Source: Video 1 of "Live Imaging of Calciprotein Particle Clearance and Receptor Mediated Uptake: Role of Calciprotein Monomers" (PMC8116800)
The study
Fetuin-A is a plasma protein that binds calcium phosphate, forming small calciprotein monomers (CPM) and larger calciprotein particles. The authors inject fluorescent versions into mice and ask how each is handled by different organs and cells.

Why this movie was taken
It follows CPM in the kidney of a living, anaesthetised mouse by intravital two-photon microscopy. Red is membrane-anchored tdTomato, expressed in all cells; blue is Hoechst 33258 (nuclei); green is Alexa488-labelled bovine fetuin-A, injected into the tail vein as a CPM preparation just after recording starts. About 90% of the labelled protein in such preparations is mineral-free fetuin-A. The paper describes the field as a glomerular filtration unit: glomerular capillaries, Bowman space and tubules. Punctate yellow autofluorescence in distal tubules is present before injection. Single panel; printed clock 0.0 to 64.0 min; scale bar 50 µm.

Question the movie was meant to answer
Where in the kidney does the green signal appear after injection, when, and how does it change over time in each compartment?

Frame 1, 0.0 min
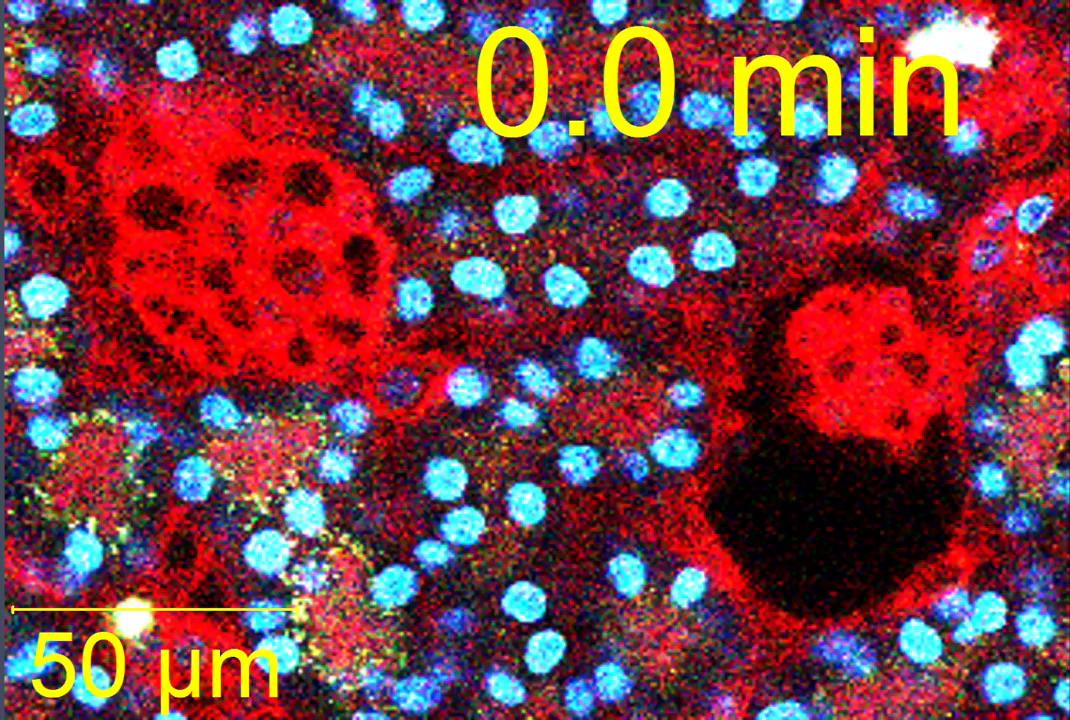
The kidney cortex is at baseline, about to receive labelled fetuin-A in its blood. Two glomeruli, outlined by membrane tdTomato, are tufts of capillary loops whose lumens appear as dark holes. One section is packed with loops; the other cuts a smaller part of a tuft hanging in a wide Bowman space. Blood pressure drives water and small solutes across fenestrated endothelium, basement membrane and podocyte slits into that space, and the filtrate then enters the proximal tubule. The surrounding Hoechst-stained nuclei belong largely to tubule epithelium, with peritubular capillaries running between the tubules.

Fetuin-A, at roughly 50–60 kDa, lies near the size where the filter becomes restrictive, and a CPM is one such protein carrying a small mineral cluster. The experiment therefore asks whether the tracer stays in blood or crosses the filter, and whether tubule cells recover it; in other work, proximal cells take up filtered proteins through megalin and cubilin. Because most of the label is mineral-free, the signal will report fetuin-A protein rather than mineral.

For now, capillary lumens and Bowman space hold no discernible tracer. The puncta in some tubules, which the paper assigns to distal segments, are pre-existing autofluorescence, probably lysosomal, and must not be counted later as uptake.

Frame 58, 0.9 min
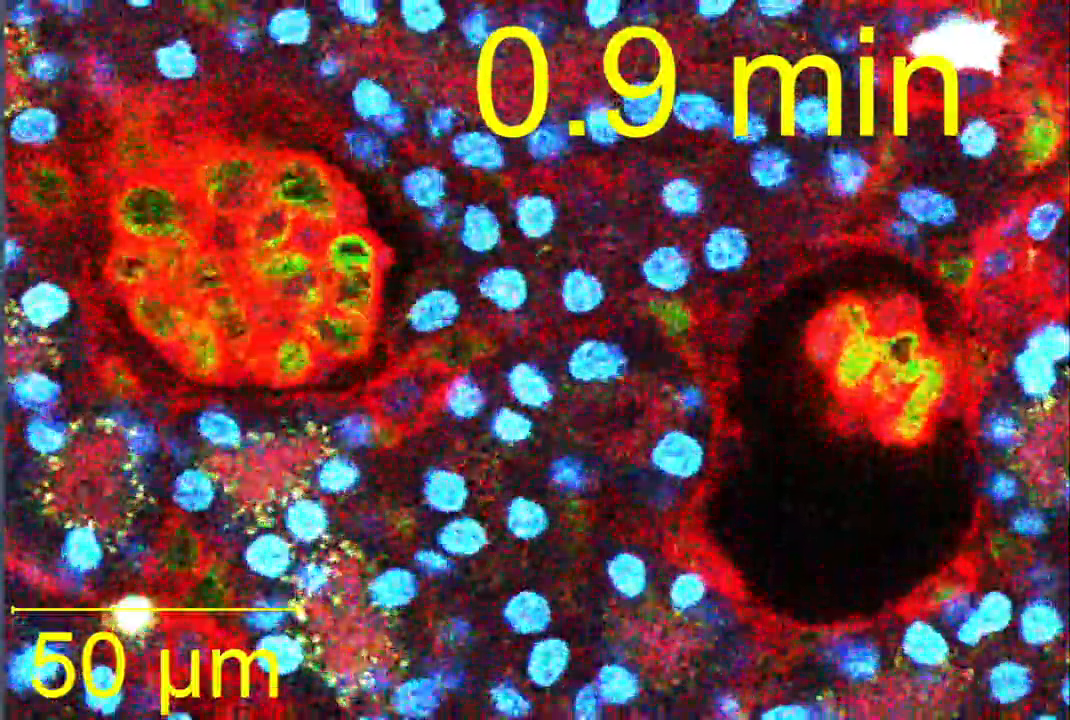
The circulation delivers labelled fetuin-A to the kidney cortex as a bolus, and the protein is so far largely confined to plasma. Tracer first appears in the loops of both glomeruli at about 0.2 min and is strong by 0.3 min. Peritubular capillaries between the tubules fill within about two seconds of the tufts, as expected when blood passes from glomerulus to efferent arteriole to peritubular bed. Both tufts and these capillaries peak together at about 0.4 min, then lose roughly a third of their label within a few seconds before holding steady. That overshoot fits the first pass of an injected bolus, diluted as it mixes into the whole plasma volume, and is too fast and too widespread for clearance. Many loops keep dark or streaked centres with brighter rims, probably because red cells exclude the tracer and travel centrally, leaving plasma at the wall.

Bowman space shows no tracer that can be told from light spilling over from its bright surroundings. The barrier may be retaining most of the protein, or a small filtered fraction may be too dilute to detect. Tubule cells show no clear new uptake.

Urinary space widens around both tufts as nearby nuclei shift. The injected volume might have raised filtration, but a change of focal plane could give the same picture.

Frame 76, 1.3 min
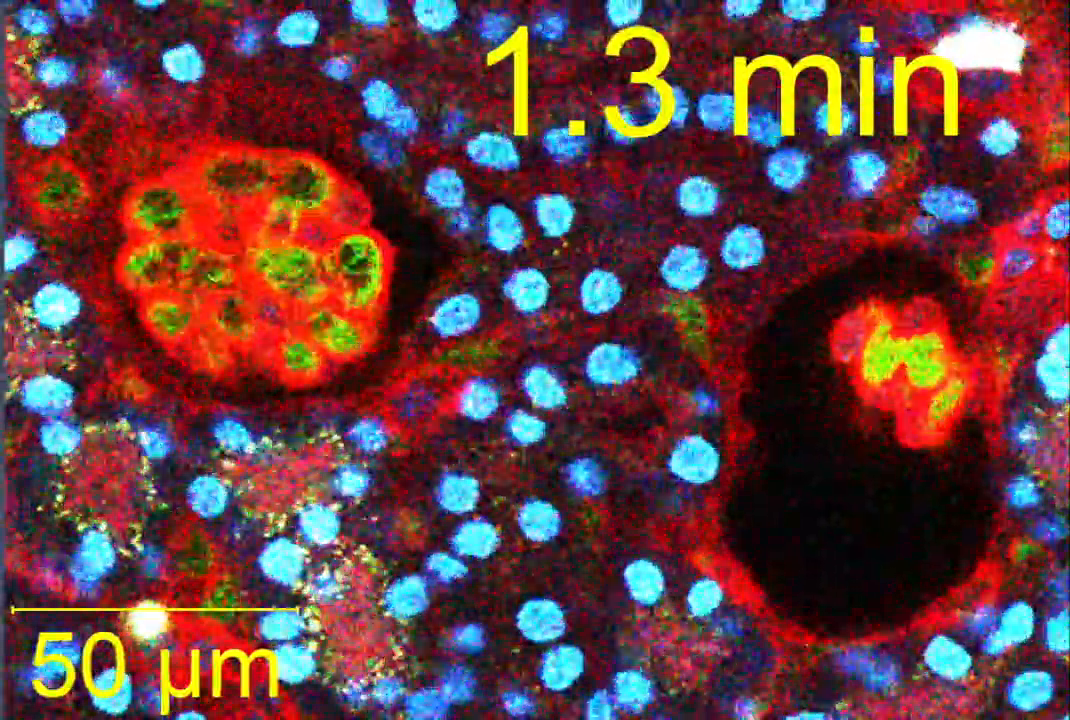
The kidney is still holding most of the labelled fetuin-A in its plasma about a minute after arrival. Glomerular loops and the peritubular capillaries between tubules stay labelled with no sustained rise or fall. The dark profiles inside the loops keep changing, and in the smaller tuft they nearly vanish by 1.3 min. That fits red cells moving through labelled plasma, so both tufts are probably still perfused.

Bowman space remains dark even where it is widest, so any filtered protein is below detection. This doesn't prove the barrier excludes it: filtrate is continually swept into the proximal tubule, where megalin and cubilin could concentrate a dilute leak. A few tiny puncta flicker within a tubule between the glomeruli, too faint and inconstant to call uptake. The autofluorescent distal puncta look unchanged.

The packed tuft shows different loop profiles and a wider urinary space on one side as neighbouring nuclei shift too, which favours tissue movement through the focal plane over a filtration change.

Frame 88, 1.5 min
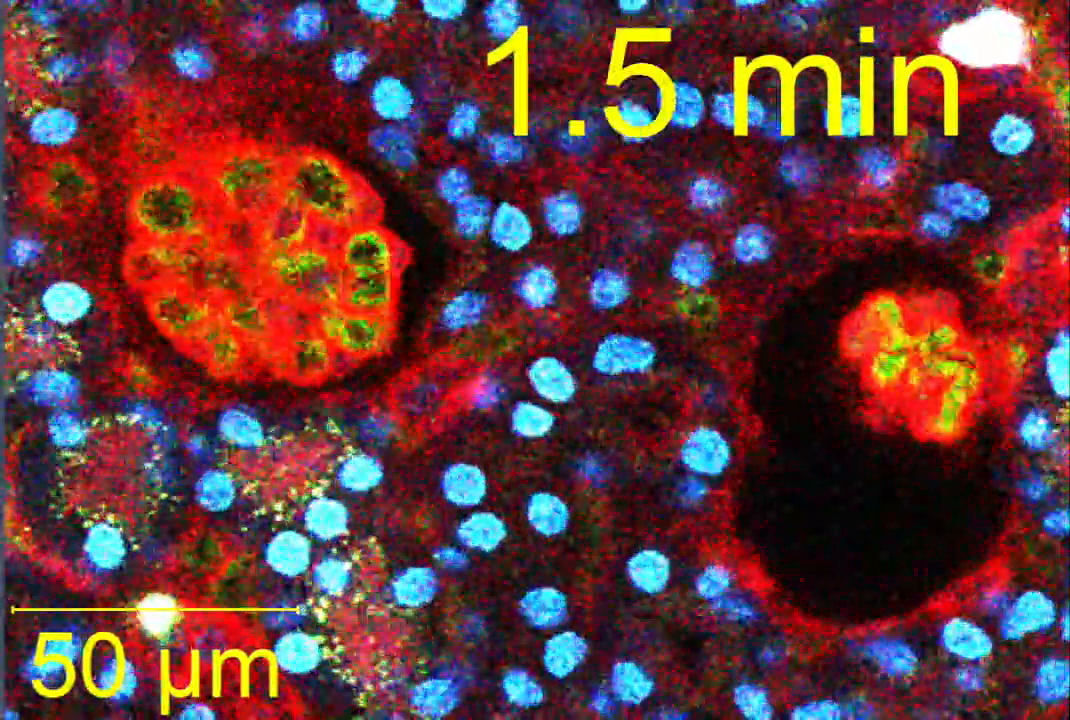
The kidney still holds the labelled fetuin-A in flowing plasma, with no detectable transfer into filtrate or tubule cells. In the smaller tuft, loops that were almost uniformly labelled at 1.3 min gain dark profiles within seconds, which then shift and break up. Such rapid reversal fits red cells passing through labelled plasma and supports continued perfusion there.

Some loops of the packed tuft look dimmer, but this is weak evidence for clearance. The tissue has moved through the focal plane again: the smaller tuft shows a larger section, nuclei between the glomeruli shift or fade, and a distal tubule with autofluorescent puncta near the smaller glomerulus largely drops out of view. Changing loop sections and red-cell content could explain the dimming, although early mixing of the tracer through the circulation might contribute.

Bowman space stays dark beside labelled capillaries, so any filtered protein remains too dilute to see. The tubule epithelium shows no convincing new puncta.

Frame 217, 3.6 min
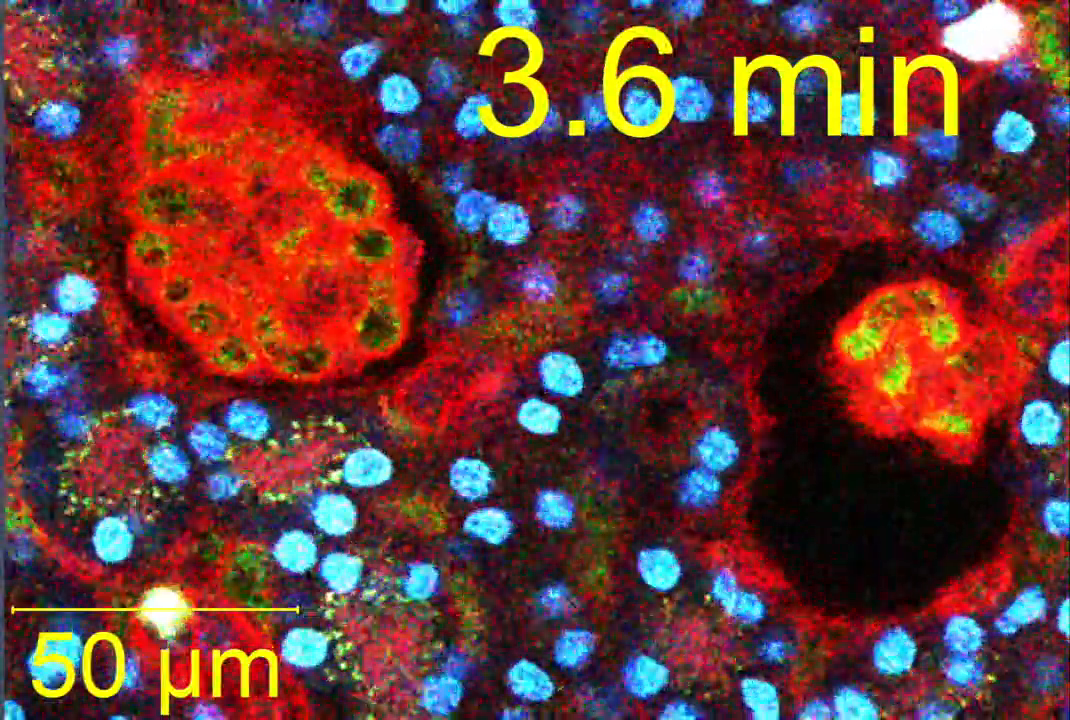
The kidney keeps carrying labelled fetuin-A in plasma for a further two minutes, still with no detectable build-up in filtrate or tubule cells. Both tufts remain labelled. One peripheral loop of the packed tuft fills almost uniformly at 2.9 min and has a dark centre again by 3.2 min, as expected if a plasma gap passes between red cells, so that loop is probably flowing. Some of its loops look duller at 3.6 min while the smaller tuft keeps bright patches, so this is not convincing clearance from the circulation.

Bowman space stays dark, and faint diffuse signal between tubules fits peritubular plasma. The packed tuft now extends further on one side, with an elongated labelled lumen there, perhaps a loop or an arteriole near the vascular pole. A punctate tubule profile also emerges below the smaller glomerulus. With nuclei shifting too, the tissue is probably still drifting through focus, so those puncta are more likely distal autofluorescence than new uptake.

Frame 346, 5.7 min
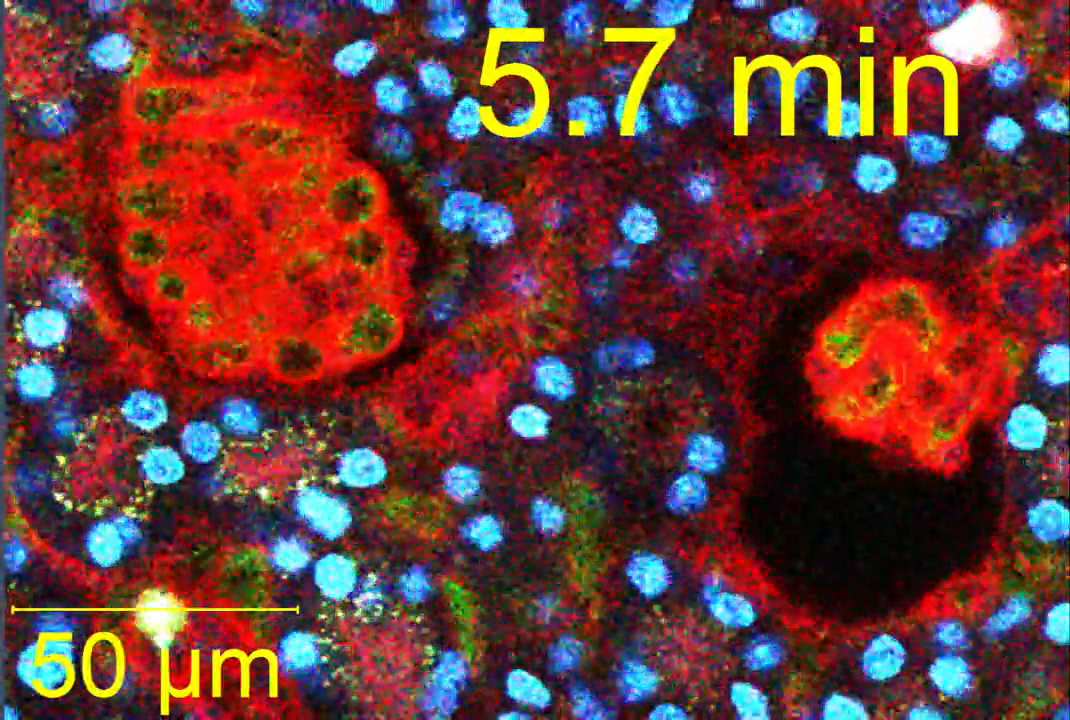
Labelled fetuin-A is still mainly in circulating plasma at nearly six minutes, but the first hints of filtration and recovery appear. In the smaller glomerulus, the middle of the wide Bowman space becomes very slightly brighter than its margins from about 4 min. Light spilling from the labelled tuft should be strongest at the margins, so a dilute filtrate is the likelier source, though the signal is barely above background. A faint, broken line of tracer also begins to mark the epithelium facing the packed tuft's urinary space from about 4.2 min. The nearby nuclei are out of sharp focus, so its true onset is uncertain.

In the smaller tuft, the plasma-filled patches of 3.6 min give way to loops with shifting dark profiles, and two loops brighten again at 5.4 min, consistent with red cells still passing. Because loop signal fluctuates this way, the dimmer look at 5.7 min does not establish clearance.

Elongated labelled channels between tubules below the glomeruli become more distinct. They are probably peritubular capillaries coming into section: their brightness waxes and wanes rather than accumulating. Continued drift exposes more of the packed tuft, where the elongated lumen noted earlier gives way to several rounded profiles, favouring capillary loops over an arteriole. Faint puncta around the tubule beside the smaller glomerulus could be autofluorescence entering focus or very early uptake.

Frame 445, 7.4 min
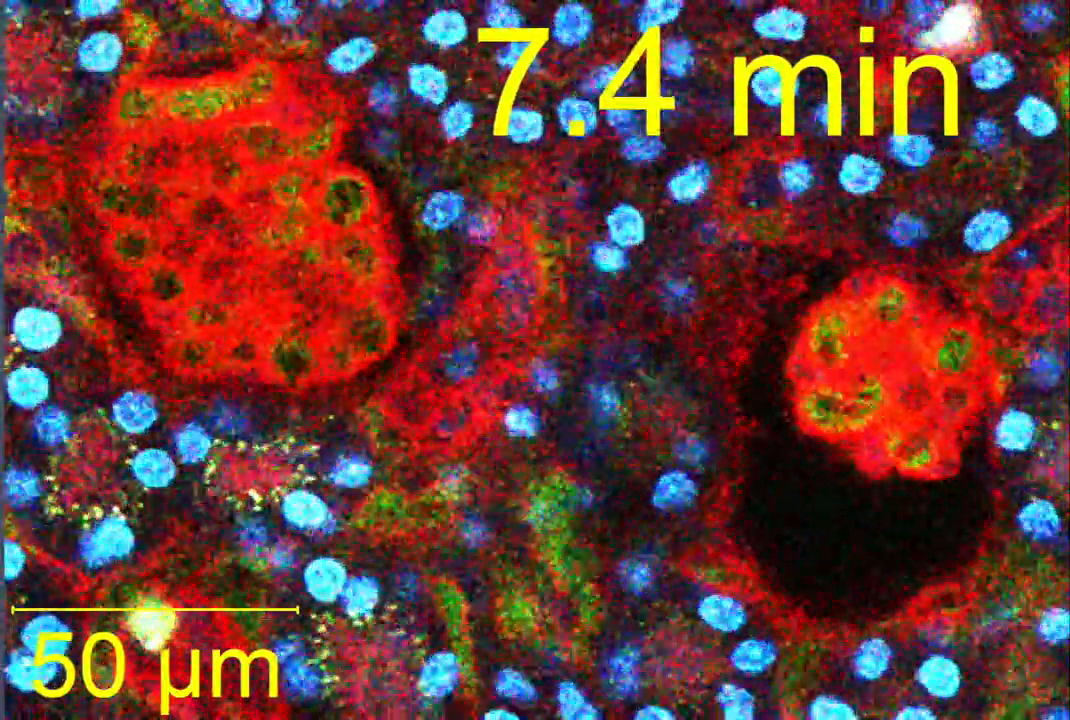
The kidney still keeps most labelled fetuin-A in plasma at 7.4 min, while signs of filtration and early recovery strengthen slightly. The faint line on the epithelium facing the packed tuft's urinary space becomes more continuous. It does so while the neighbouring nuclei dim, so sharper focus does not explain it, and early apical uptake is plausible. The middle of the smaller glomerulus's Bowman space stays slightly brighter than its margins, which fits a very dilute filtrate.

In the smaller tuft, one pair of neighbouring loop profiles fills almost evenly at 6.9 min, then shows dark interiors again, as expected if red cells keep passing. Another loop gains label from 6.6 min, but tissue drift brings a rounder, larger section into view, so this need not mean newly opened flow.

The channels between tubules look broader and join into a branching pattern by 7.4 min, after dimming at 7.1 min. That favours peritubular capillaries coming into section, although some protein leaking into the interstitium could add to it.

The tubule beside the smaller glomerulus gains a little tracer-rich grain by about 7 min and then wavers, still too weak to call uptake. An elongated labelled lumen is again prominent in the packed tuft, so the earlier preference for loops over an arteriole was premature.

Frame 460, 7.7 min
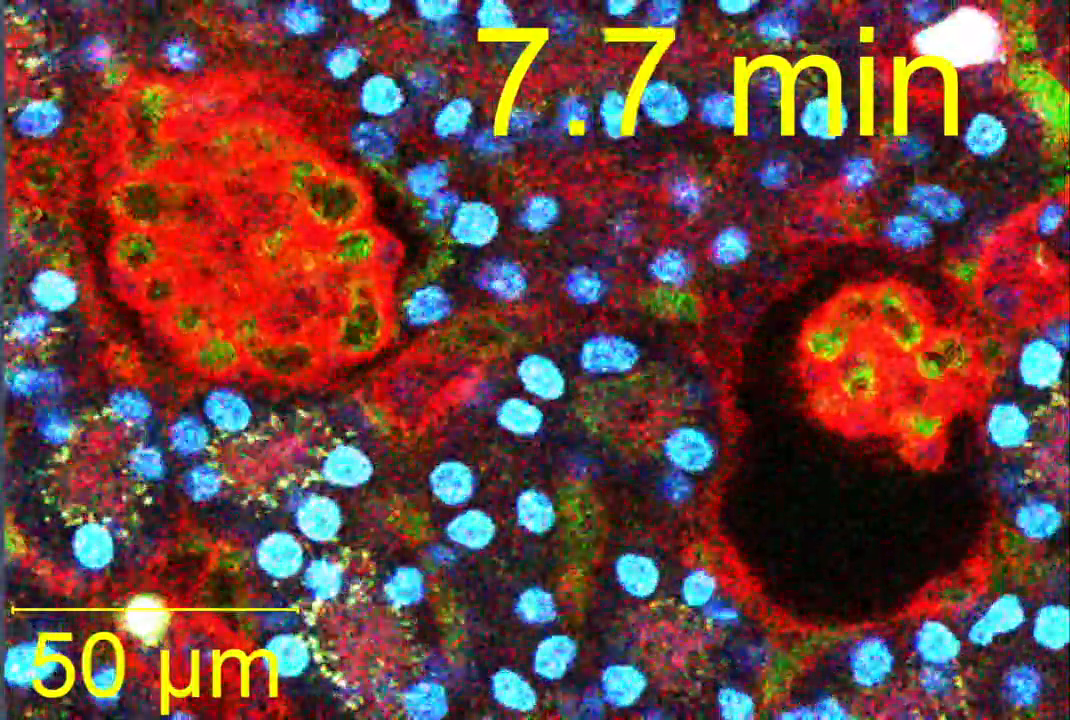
The kidney still holds labelled fetuin-A mainly in plasma, and the main change is in which tissue is sampled. After near-stability to 7.5 min, within seconds nuclei appear throughout the epithelium between the glomeruli, the smaller tuft shrinks to a lobed section and the packed tuft shows different loops. All compartments changing together favours an abrupt tissue shift, perhaps from breathing, a body movement or refocusing, over a response to the protein.

The shift exposes label that was already building. The line on the epithelium facing the packed tuft's urinary space is suddenly much brighter, and the tubule beside the smaller glomerulus shows a clearer granular haze. The step itself is focus, but at 0.9 min, with nuclei equally sharp, neither structure carried such tracer-rich signal. Apical uptake during the intervening minutes is therefore likelier than autofluorescence.

Loops in both tufts keep labelled rims around dark interiors, as expected if red cells exclude tracer from much of the lumen. The branching channels between tubules narrow and dim, while labelled patches appear elsewhere between tubules. This fits peritubular capillaries leaving and entering section, and weakens the idea of interstitial leakage. Bowman space keeps only its faint glow.

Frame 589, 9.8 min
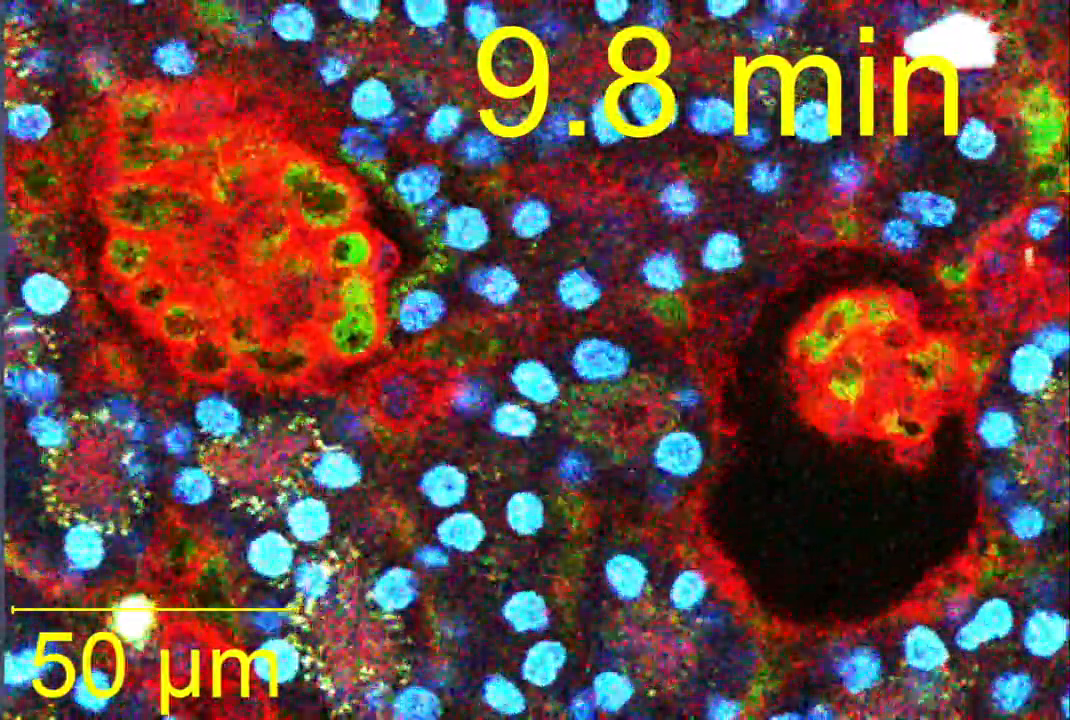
Proximal tubule cells have probably begun recovering filtered fetuin-A. Along the urinary space of the packed tuft, the neighbouring epithelium carries a finely granular band facing the lumen, diffuse at 7.7 min but distinct from about 7.8 min on. Nuclei sharpen at the same time, so focus explains the sudden step. The band then brightens by a further quarter or so between 8.0 and 9.8 min while the nuclei stay equally sharp, which points to real gain. The tubule beside the smaller glomerulus also keeps a granular ring around its lumen. Both persist mainly in the labelled-protein channel, unlike the distal puncta, which have the mixed signal of autofluorescence. Persistent apical grains fit endocytosis of a dilute filtrate, probably through megalin and cubilin.

The middle of the smaller glomerulus's Bowman space glows faintly and a little more than at 7.4 min, consistent with slow filtration. Plasma still holds most of the visible tracer: neighbouring loops at the packed tuft's edge brighten at 9.8 min, probably as fewer red cells occupy them, while loops in the smaller tuft keep fluctuating.

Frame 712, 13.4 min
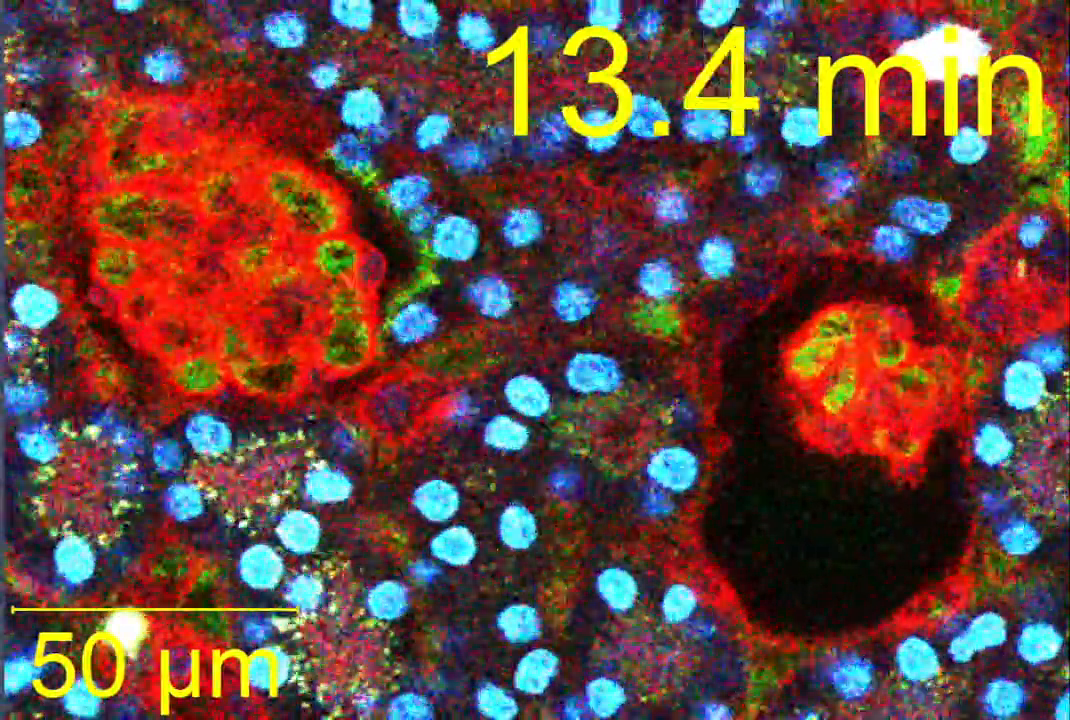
The epithelium at the urinary space of the packed tuft is probably continuing to recover filtered fetuin-A. Its granular, lumen-facing band persists throughout and forms a brighter, more continuous line by 13.4 min, while the adjacent nuclei stay in similar focus. This strengthens the case for uptake over a focus effect, though slight tissue drift could still sharpen the line. Cuboidal-looking cells bordering the space suggest the urinary pole, where the first proximal cells meet fresh filtrate. Tracer held at their apical side would fit binding to megalin and cubilin and early endosomes, but neither is labelled here.

The tubule beside the smaller glomerulus also spreads its faint granular ring a little, with its nuclei unchanged, so it may be taking up protein too, far more weakly. The distal autofluorescent puncta look unchanged. The glow in the middle of the smaller glomerulus's Bowman space keeps creeping up, as expected of a dilute filtrate. Plasma remains labelled: the packed tuft's bright edge loops at 9.8 min regain dark interiors by 10.1 min, as red-cell passage predicts. A labelled patch between the glomeruli is clearer at 13.4 min, probably a peritubular capillary.

